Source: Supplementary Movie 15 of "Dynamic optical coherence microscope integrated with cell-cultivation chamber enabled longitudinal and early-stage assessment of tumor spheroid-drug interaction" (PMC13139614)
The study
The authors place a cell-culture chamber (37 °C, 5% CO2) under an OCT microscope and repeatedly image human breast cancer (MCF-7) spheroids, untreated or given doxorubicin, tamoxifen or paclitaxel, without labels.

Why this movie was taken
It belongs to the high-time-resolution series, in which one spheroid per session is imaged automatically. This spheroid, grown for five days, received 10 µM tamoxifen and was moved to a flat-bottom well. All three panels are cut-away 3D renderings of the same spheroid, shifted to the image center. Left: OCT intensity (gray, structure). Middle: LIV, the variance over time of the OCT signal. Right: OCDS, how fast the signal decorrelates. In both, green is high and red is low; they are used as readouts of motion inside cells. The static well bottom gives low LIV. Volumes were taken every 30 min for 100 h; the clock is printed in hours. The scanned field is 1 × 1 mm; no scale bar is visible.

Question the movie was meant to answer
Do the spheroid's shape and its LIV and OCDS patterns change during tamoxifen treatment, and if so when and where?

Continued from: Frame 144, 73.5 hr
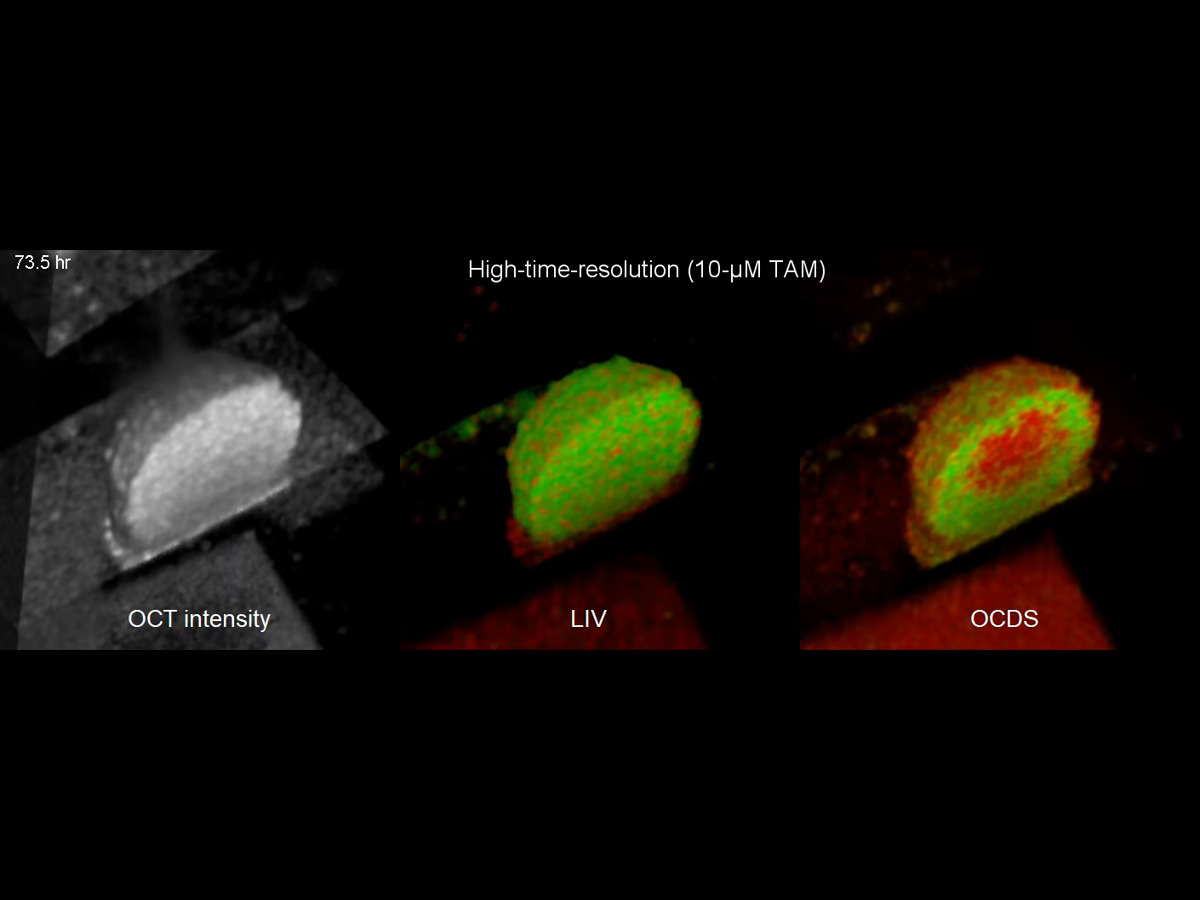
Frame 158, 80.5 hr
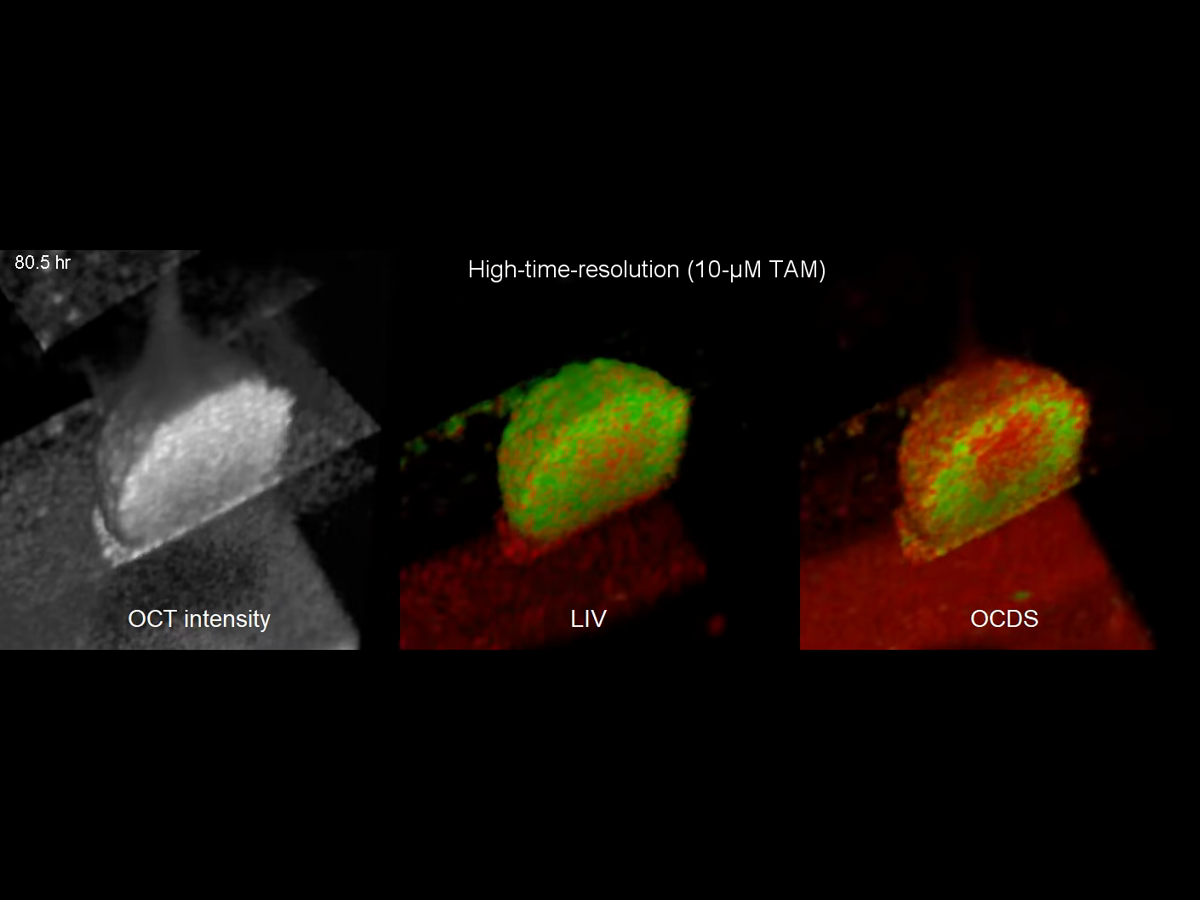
The spheroid's cells now begin to lose the amplitude of their motion, not only its speed. LIV in the center, still high at 73.5 hr, falls steeply from about 75 to 76 hr; low-LIV specks multiply and by 79.5 to 80.5 hr gather into a central patch. Slow movement therefore no longer describes all central cells, and some are probably becoming nearly still. Outer cells lose LIV too, but less.

The surface cells weaken broadly. Low-OCDS patches increase at the drug-exposed surface by 74.5 hr, before the dark band closes, and cover most of it by 80.5 hr. A haze above the spheroid could lower OCDS near the top, but the sides change too. Untreated spheroids keep their rim OCDS, which supports drug injury, probably through membranes or mitochondria, alongside a supply-limited center.

The OCDS core does not clearly expand, but the shell around it is nearly exhausted: only broken high-OCDS patches remain, as active and failing cells mix. The upper tissue stays bright in OCT intensity and the shadow on the well bottom deepens, so the mass is more opaque than on the first days. The surface looks rougher by 80.5 hr, possibly from loosening outer cells, but the main mass stays cohesive and the low-LIV basal clump remains.

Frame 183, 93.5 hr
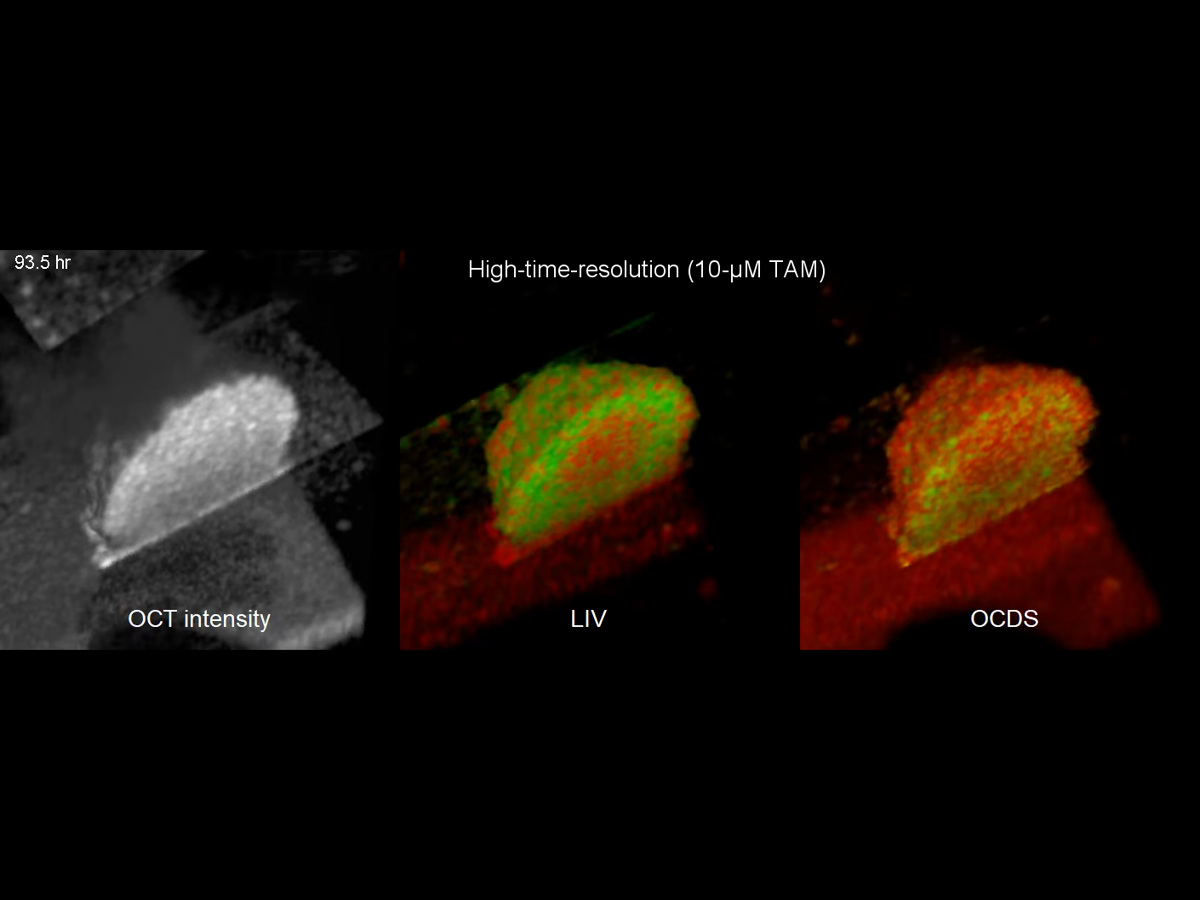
The spheroid loses its last fast-moving layer, and its center goes still. The remaining high-OCDS shell breaks up and is gone apart from a few flecks by about 83 to 85 hr, on the basal side as well as the exposed side, so cells throughout the section now move slowly. Untreated spheroids keep a wide fast layer to 100 hr, so this collapse is probably the main effect of tamoxifen. It agrees with other MCF-7 spheroids, where low LIV and low OCDS after 10 µM tamoxifen coincided with dead-cell staining [PMC10858208].

In LIV the low specks merge into a compact central core by 85 hr. It survives the false LIV surge beside the spheroid at 87.5 hr and is broader and denser at 93.5 hr. Many cells there are probably nearly still, dying or dead, although OCT intensity still shows no bounded necrotic core. Central OCDS is slightly less low than at 73.5 hr; this is probably not recovery, since noise can raise OCDS where real fluctuation is weak.

The tissue around the core still has higher LIV, so its cells probably keep moving, only slowly. At the surface low OCDS is widespread and low-LIV patches become commoner. The mass stays cohesive, but its outline bulges a little wider from about 88 hr, which could be swelling, loosening or a changed view.

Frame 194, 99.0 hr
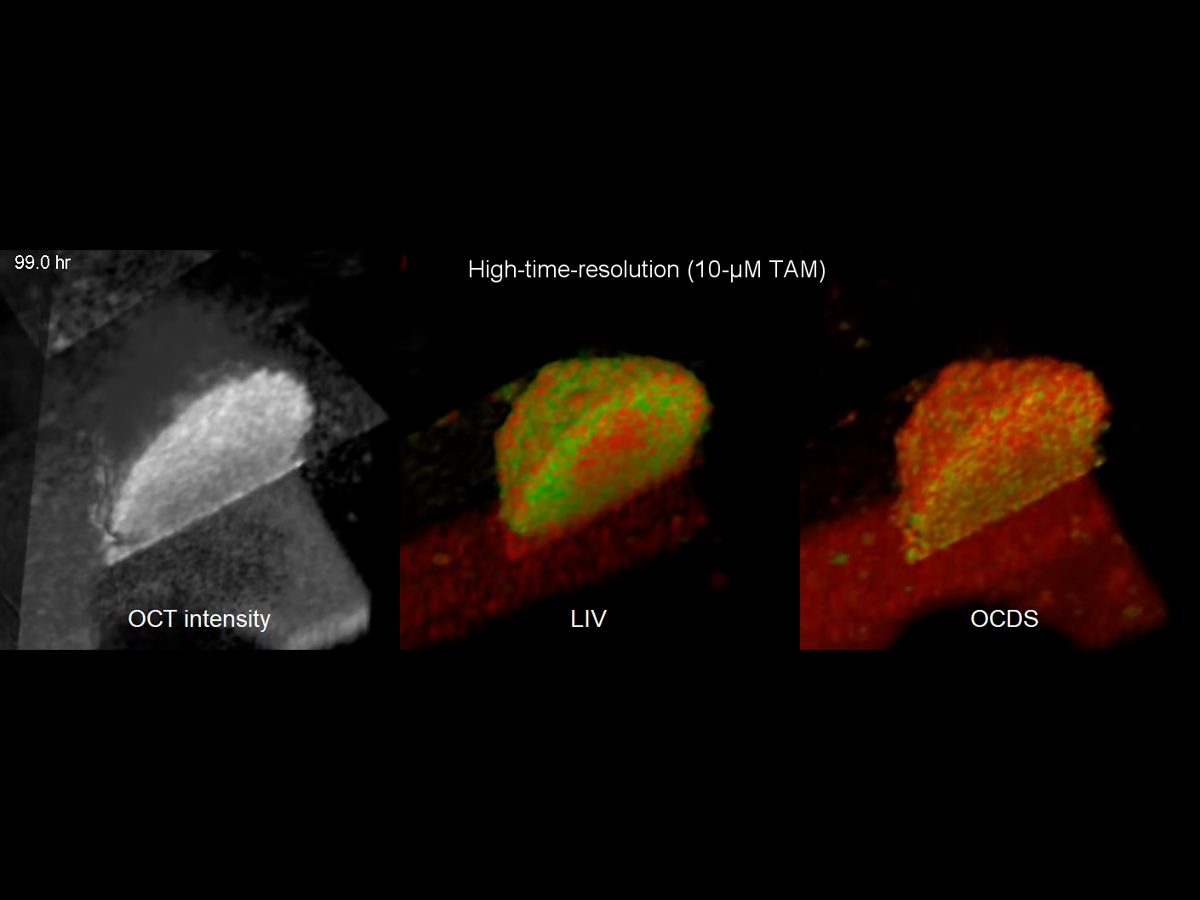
The spheroid's cells keep losing amplitude of motion, with speed already low almost throughout. The low-LIV core persists, spreads gradually through the section and by 99 hr looks more ragged and extends toward the far side. A band of higher LIV still surrounds it, but LIV there and at the drug-exposed surface is also lower than at 93.5 hr. Cells in that band probably still move their contents, slowly and with shrinking amplitude as their ATP supply fails.

OCDS has little left to lose. The fast shell had gone before this interval; its last scattered high-OCDS flecks fade by 98 to 99 hr, and the basal layer is an even, intermediate OCDS, where weak signal at depth could contribute. Low-LIV patches remain common at the surface, continuing to fit outer injury alongside central starvation.

The spheroid stays cohesive and does not shrink. Activity has thus failed well before structure, perhaps because junctions and matrix outlast ATP-driven motion. The study's untreated spheroid (Supplementary Movie 13) also has a broad slow core by this time, but its outer cells remain active and its outline is larger, so tamoxifen most likely accounts for the loss outside the center.

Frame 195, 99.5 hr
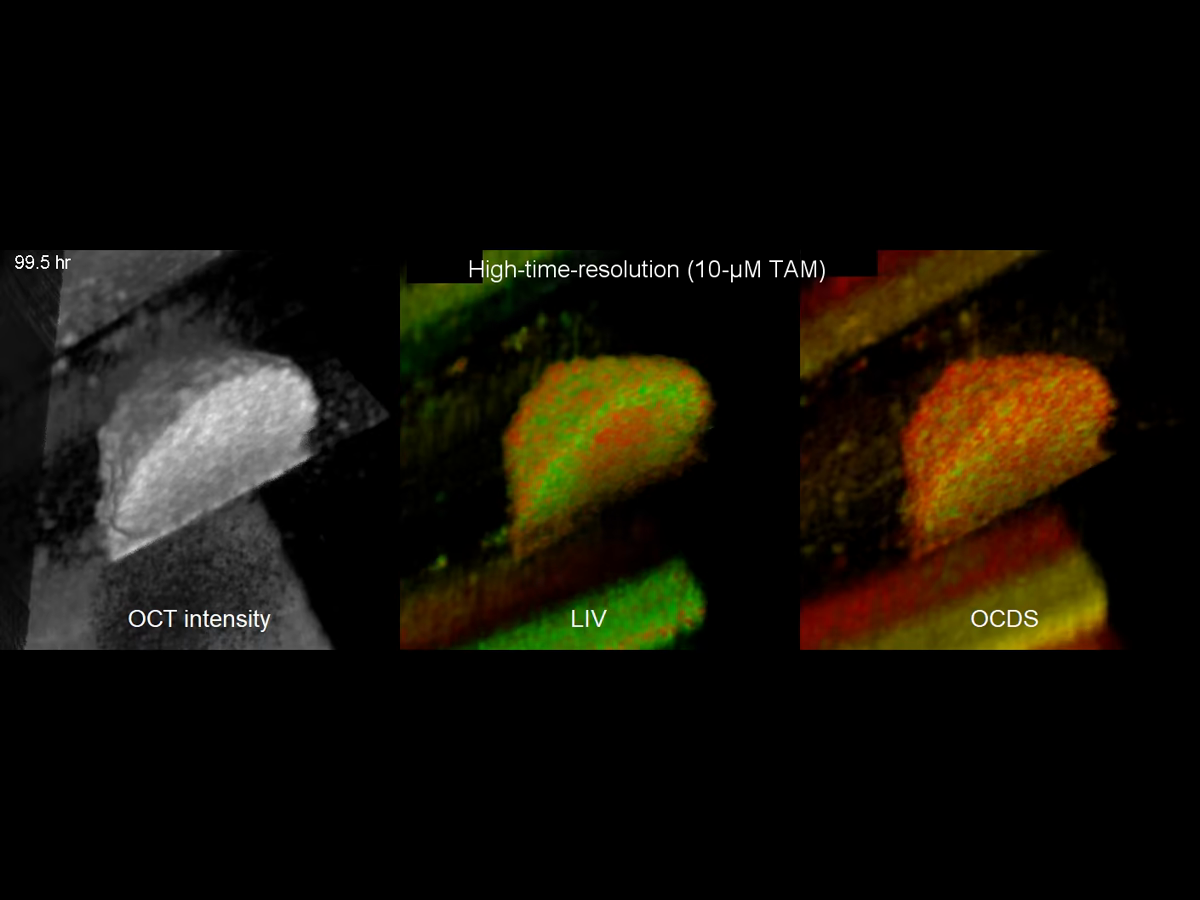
The spheroid's cells show no trustworthy new change over this last half hour; the slowed state holds. A compact low-LIV core remains at the center inside a band of higher LIV, so nearly still, probably dying or dead cells still sit among cells that keep moving their contents. OCDS stays low to intermediate almost throughout.

LIV dulls along the base, while LIV in the core and OCDS in several regions look slightly raised, but bands of false high LIV and altered OCDS appear beyond the well bottom and in the medium at the same time. Sample motion or a reference shift is therefore likelier than sudden basal injury or central recovery. The core's extension toward the far side at 99.0 hr is less evident, and this disturbed volume cannot show whether it was real.

Low-LIV and low-OCDS patches persist at the drug-exposed surface, still fitting outer-cell injury alongside central starvation. The mass remains cohesive, so after 99.5 hours activity has declined far more than structure.

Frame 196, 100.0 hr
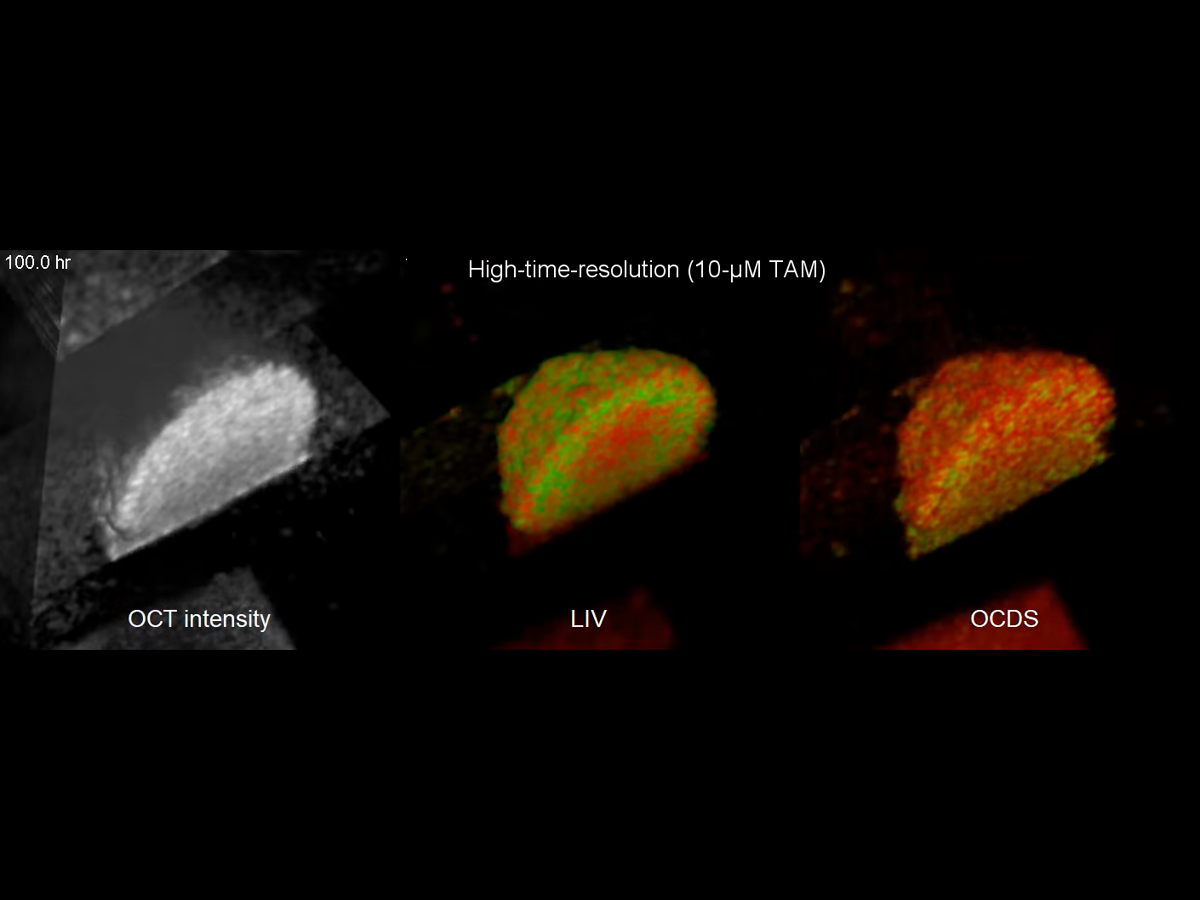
The spheroid ends with its center nearly still, a band of weakly moving cells around it and a failing surface. Once the false LIV bands clear, the low-LIV core looks broad and elongated toward the far side, as at 99.0 hr, so that extension was probably real and was masked at 99.5 hr. Half an hour is too short to call any further gain new spread.

Cells in the surrounding band keep higher LIV than the core but mostly low-to-intermediate OCDS, so they probably still move their contents, only slowly. The slight rise in core LIV and OCDS at 99.5 hr has gone, supporting an artifact rather than recovery.

Low OCDS still covers much of the drug-exposed surface, fitting tamoxifen injury added to central starvation. In the study's untreated spheroid (Supplementary Movie 13) at the same hour only the core is slow and the outer cells remain active. Haze hides part of the surface in OCT intensity, but LIV and OCDS show the mass still cohesive.

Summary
MCF-7 cells in a spheroid adhere to one another and depend on oxygen and nutrients diffusing in from the medium. ATP-driven transport and cytoskeletal activity probably produce much of the motion that LIV and OCDS report. At 0 hr the cells are active almost everywhere except in a small central core. Over the first day the mass enlarges, the core's low-OCDS patch fades, and its low-LIV zone loosens into specks and broadens. Central cells then slow: a low-OCDS spot is faint at 33 hr, distinct by 36 hr and fills nearly half of the section by 73.5 hr, while central LIV rises to match the outer tissue. Surface cells begin to lose OCDS between 55 and 60 hr, as the outline roughens. By 70 hr the upper tissue scatters more and casts a shadow on the well bottom. Central LIV collapses from about 75 hr, forming a compact core by 85 hr, and the last fast shell is gone by 83 to 85 hr. The mass stays cohesive to 100 hr. Starvation probably explains much of the slow core; tamoxifen probably explains the loss outside it.

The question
Yes, the activity patterns change strongly and the shape modestly. OCDS falls first in the center (33 to 73.5 hr), then at the surface (from 55 to 60 hr, most of it by 80.5 hr) and in the shell between (thinning from about 62 hr, gone by 83 to 85 hr). LIV keeps a broadening, speckled central zone to about 55 hr, evens out near 65 to 74 hr, then falls from about 75 hr, most in the center. The outline widens by about a quarter by 70 hr, roughens from about 55 hr and does not break up or shrink. This movie has no control of its own, but untreated spheroids of the same study help. They also grow a slow core, starting near 25 hr (Supplementary Movie 13) or 80 hr (Supplementary Movie 9), so the core is not specific to tamoxifen. They keep an active rim and shell to 100 hr, so that later loss is probably the drug's. Other work on MCF-7 spheroids at 10 µM tamoxifen also found falling LIV and OCDS that coincided with dead cells [PMC10858208].

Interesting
1. The initial quiet core loses its low OCDS within hours, and its low LIV becomes broad and speckled. An untreated spheroid loses its OCDS patch too, so recovery from transfer is possible. I am fairly sure of the change, not its cause. Oxygen probes and viability staining at 0, 12 and 24 hr would test this.

2. Central OCDS falls for about 40 hr while central LIV is steady or rising, and only then does LIV collapse. Cells may slow before their motion weakens, or loose contents of dying cells may drift. I am confident of the order, less of the meaning, since an untreated spheroid can also have a slow core with high LIV. Graded ATP depletion, fixed spheroids and tracked mitochondria would test it.

3. Surface cells weaken while the slowed center is still surrounded by a fast shell, which is squeezed from both sides, and the tissue becomes more opaque soon after. This suggests two separate injuries. I am fairly sure of the surface loss, since untreated rims do not show it, but haze, shadowing and single spheroids limit the claim. Replicate vehicle controls, estrogen-receptor knockout and sections stained for hypoxia and cell death could separate drug injury from starvation.

